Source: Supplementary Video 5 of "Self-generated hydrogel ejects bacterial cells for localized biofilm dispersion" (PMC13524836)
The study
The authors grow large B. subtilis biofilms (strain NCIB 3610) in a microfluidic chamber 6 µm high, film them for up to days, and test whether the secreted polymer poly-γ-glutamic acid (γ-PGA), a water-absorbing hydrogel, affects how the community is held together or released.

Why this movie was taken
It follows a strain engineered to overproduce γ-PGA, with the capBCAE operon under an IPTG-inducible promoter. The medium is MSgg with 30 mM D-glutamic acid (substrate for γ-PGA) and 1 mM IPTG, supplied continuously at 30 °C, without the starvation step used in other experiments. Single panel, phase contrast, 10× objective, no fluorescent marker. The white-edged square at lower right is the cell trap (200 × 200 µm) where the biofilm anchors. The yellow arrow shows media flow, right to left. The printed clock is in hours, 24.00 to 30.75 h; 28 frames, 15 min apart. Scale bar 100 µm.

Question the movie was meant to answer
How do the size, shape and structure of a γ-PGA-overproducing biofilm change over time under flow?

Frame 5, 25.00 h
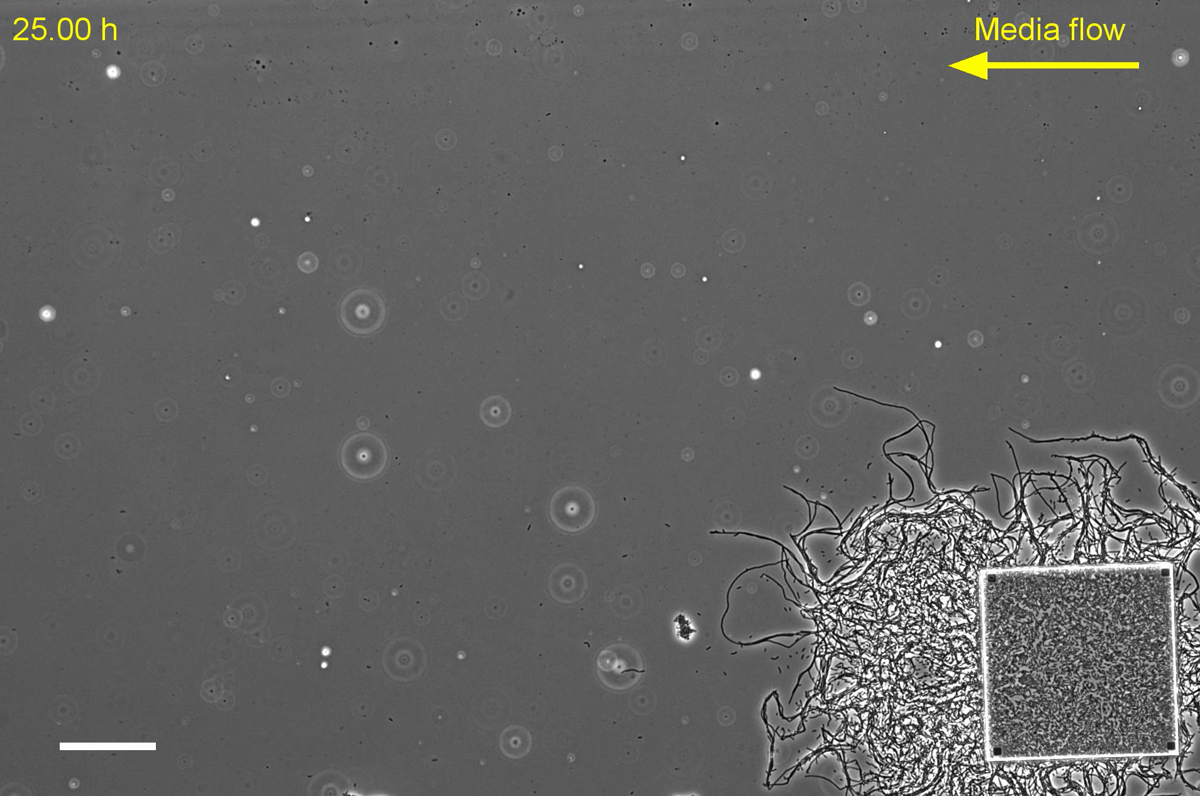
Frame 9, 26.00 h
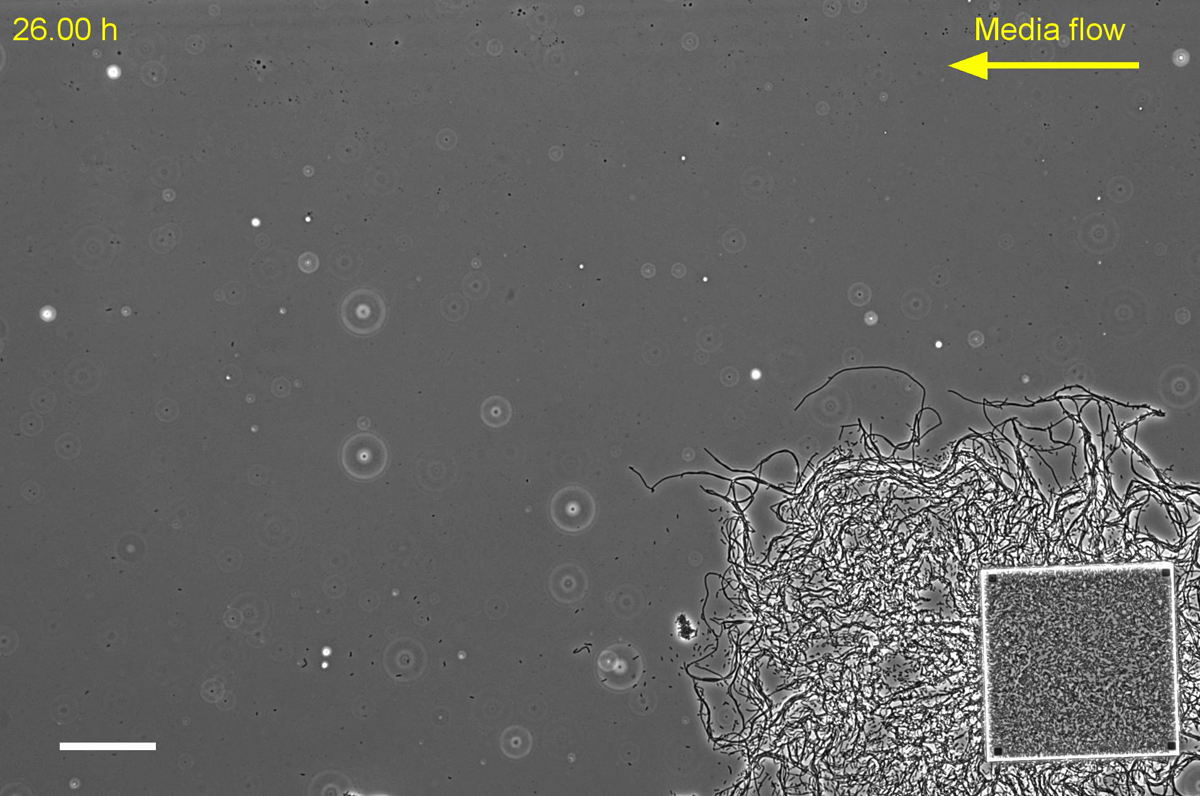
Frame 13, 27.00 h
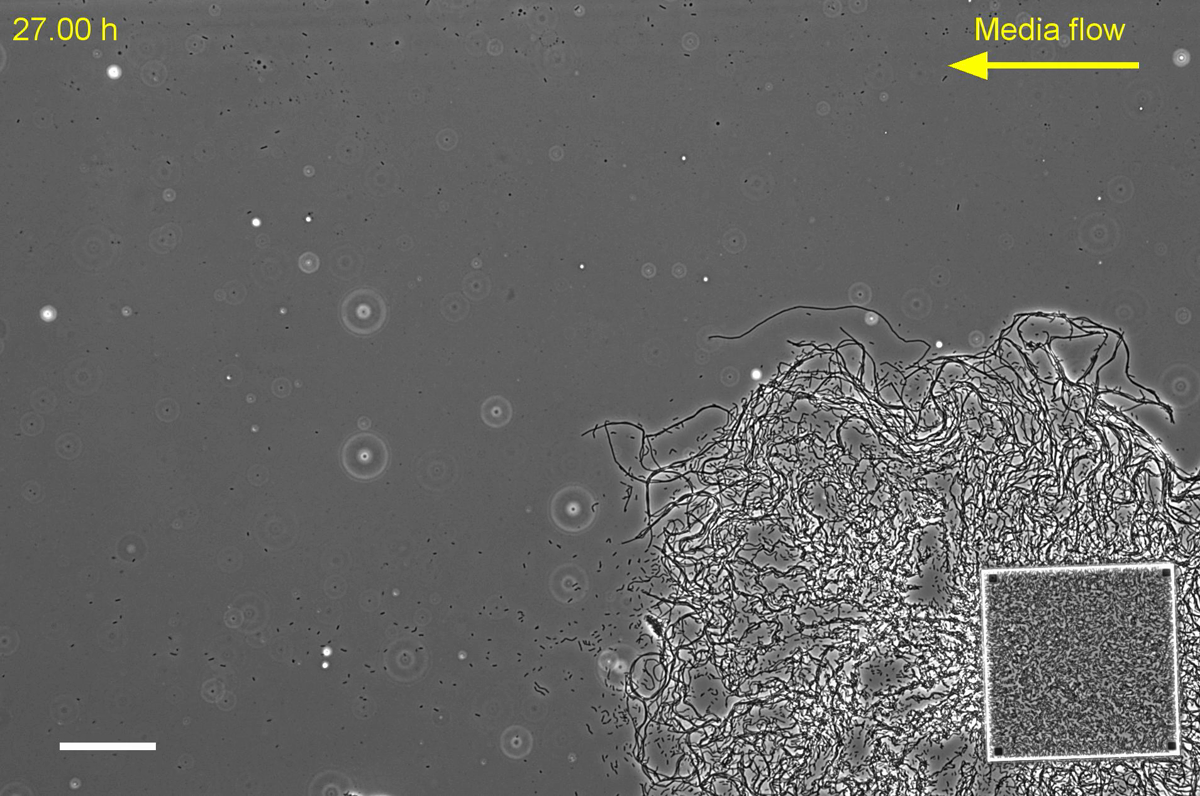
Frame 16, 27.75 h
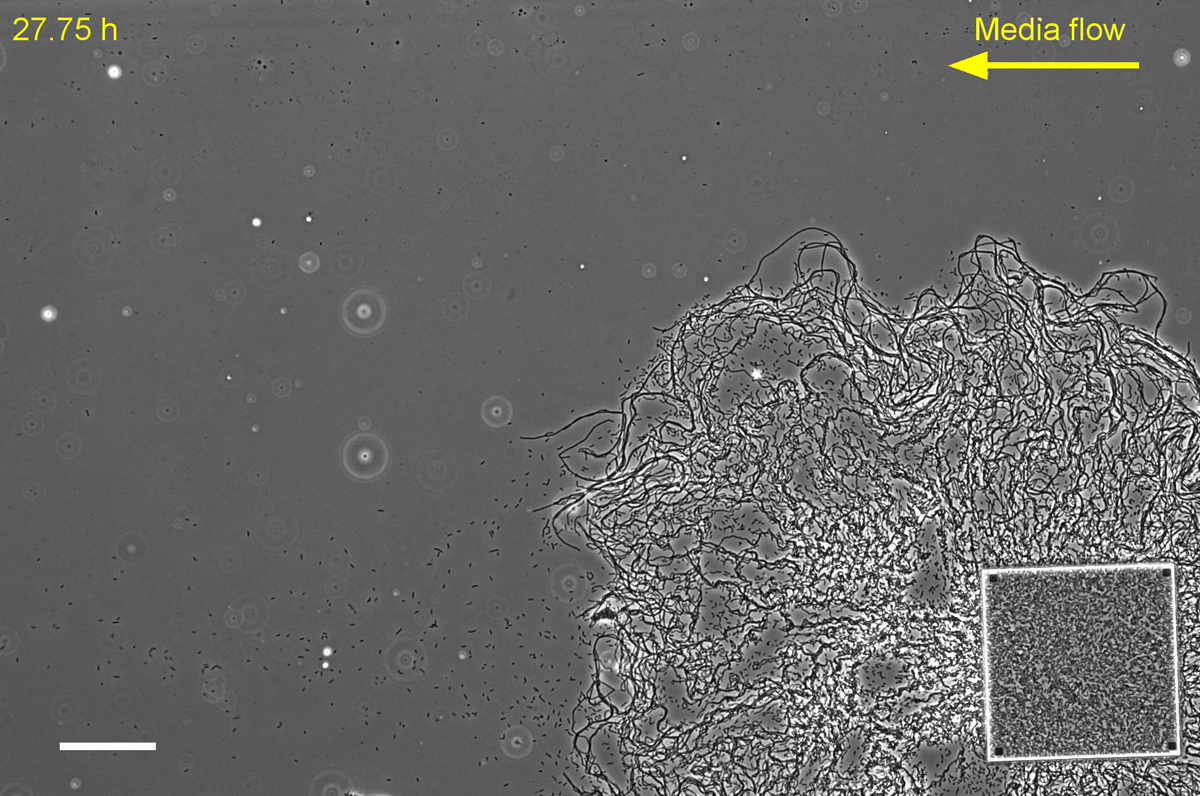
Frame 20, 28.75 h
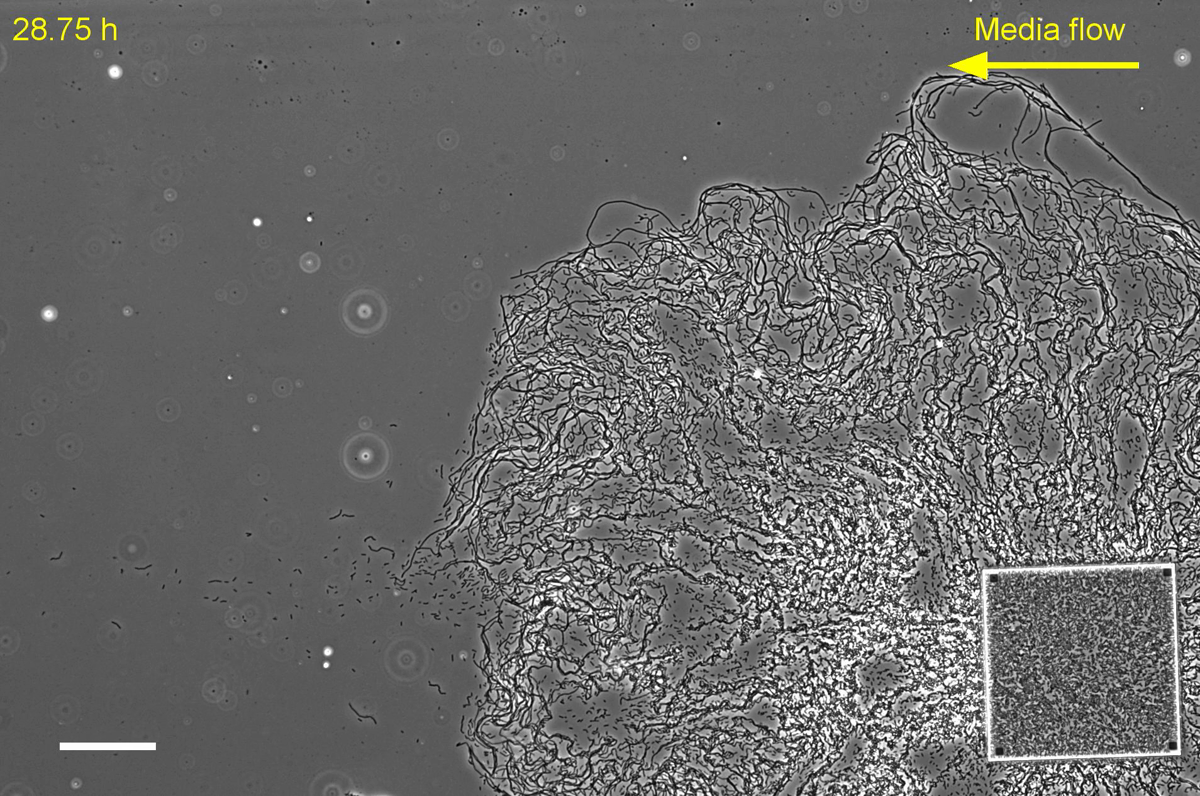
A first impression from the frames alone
Single-cell release is concentrated on the part of the front that lies downstream of the cavity band. Seen: from about 25.75 h to 28.50 h the cloud of short cells is densest beside the part of the front directly downstream of the trap. The front farther toward open medium sheds fewer cells. Cavities holding short cells open in the same band of tissue. Inference: the cavities could connect into a leaky internal route carrying separated cells to one outlet. This would be release from the interior rather than erosion along the whole rim. The main rival is a slow-flow wake behind the trap and colony that simply retains cells shed anywhere.

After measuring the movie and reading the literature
Loose cells collect behind the biofilm, downstream
In one gel-overproducing bacterial biofilm, loose single cells are densest just downstream of the colony in all 12 frames checked, but where they are densest does not match where the internal cavities lie, and flow around the colony may be what gathers them.

What could not be tested comes first: no frame shows the flow itself, no cell can be followed at 15 min per frame, and there is one biofilm with most of its lower half out of view. The pattern below is seen; its cause is inferred.

This biofilm makes extra gamma-PGA, a water-swelling polymer. From 25.75 h loose short cells appear just downstream of it. The first reader saw them concentrated on the trap's axis and proposed that cavities feed them to one outlet.

The concentration is real. In 12 of 12 frames the densest sector lies within 10 degrees of the trap's downstream axis. Pooled density is about 13 times that of the flank, and 8.7-16.3 times over other thresholds, shell widths and centres. If the colony's centre is really lower than the trap, the peak sits somewhat above the axis. The cloud grows until 27.75 h, more than halves in the next frame, and after 28 h peaks at a notch. Few cells stay at one spot between frames.

The cavity explanation is not supported. Cavities hold short cells, but also lie 20-50 degrees off the axis, where few cells appear outside. Cavity area and cloud density are unrelated over ten sectors, for all cavities (rho 0.04) and for those near the rim (rho -0.05). One sector, just below the axis, is rich in both, and ten sectors give little power, so a local link is not excluded.

A plainer reading is flow. Fluid speeds along a colony's flanks and slows to a stagnation point behind it (established physics). Cells shed evenly would then look dense behind and sparse at the sides. A sketch of this beats a flat profile in 12 of 12 tests, yet fits none of them within counting noise, and fits worse if the centre is lower. It underpredicts the early cloud and the late notch. I put lee gathering as the main cause at 55% and local release at the front at 30%.

Both wild-type movies show interior cells leaving locally, but without a flow arrow; the overproduction simulation has no single outlet. The paper reports local release in wild type, and voids and cluster shedding in the overproducer; I read legends, not images. Lee-side gathering of bacteria is published for pillars, and voids from interior dispersal for another species. What is left as new is a description. Tracer beads and filming at seconds per frame would decide.

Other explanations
1. Local release at the lee front without a cavity network, like the wild-type 'river', about 30% as the main cause. For: the misfits above, the peak at a notch after 28 h, the paper's interior-cell ejection. Against: not seen directly; outer tissue motion could not be matched, which leaves it untested, not excluded.
2. Cavities joined into one leaky route to a single outlet (reader's idea), about 10%. For: the -10 to 0 deg sector is rich in both; some cavities open near the front by 29.75 h. Against: no overall relation in two cavity measures; cavities at 20-50 deg have little cloud beside them; tissue strands separate most cavities from the front in frames 16-21. Connections were judged by eye in projection; 0 cells were followed.
3. Detection artefact, dust or debris, about 5%. Against: visible by eye and stable over thresholds. Debris could still disturb flow near the origin.

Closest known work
Nearest: PMC13524836 (source, opened): same strain and movie, with local ejection in wild type and voids in the overproducer. Left as new: only the description that single cells collect at the lee face about 4 h before clusters break off, in one biofilm.
PMC7275075 (opened): motile P. aeruginosa and E. coli reach and attach to the leeward side of pillars; it cites accumulation behind obstacles in shallow channels. Same: gathering at the lee. Differs: cells arrive from the incoming suspension and attach.
PMC10746223 (opened): P. aeruginosa native dispersion leaves central voids. Same: voids tied to interior release. Differs: species, signal, no outlet map.
PMC11627390 (opened): V. cholerae dispersal starts at the periphery, with local 'hot spots'. Differs: no downstream outlet in the passages read.

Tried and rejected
Cavity against cloud by angle: no relation for all cavities or rim cavities. A texture-based cavity map by row was too crude and was replaced. Even-shedding flow sketch: far better than flat, but rejected as a complete account. Tissue displacement: matching failed in most outer windows; inner tissue moved 0-5 px per frame in most matched windows, so it does not test for a river. Wild-type count by image zone: mouth visible early, the upper zone fills later, flow direction unmarked. No repeated frames: consecutive differences 6.9-37.0.

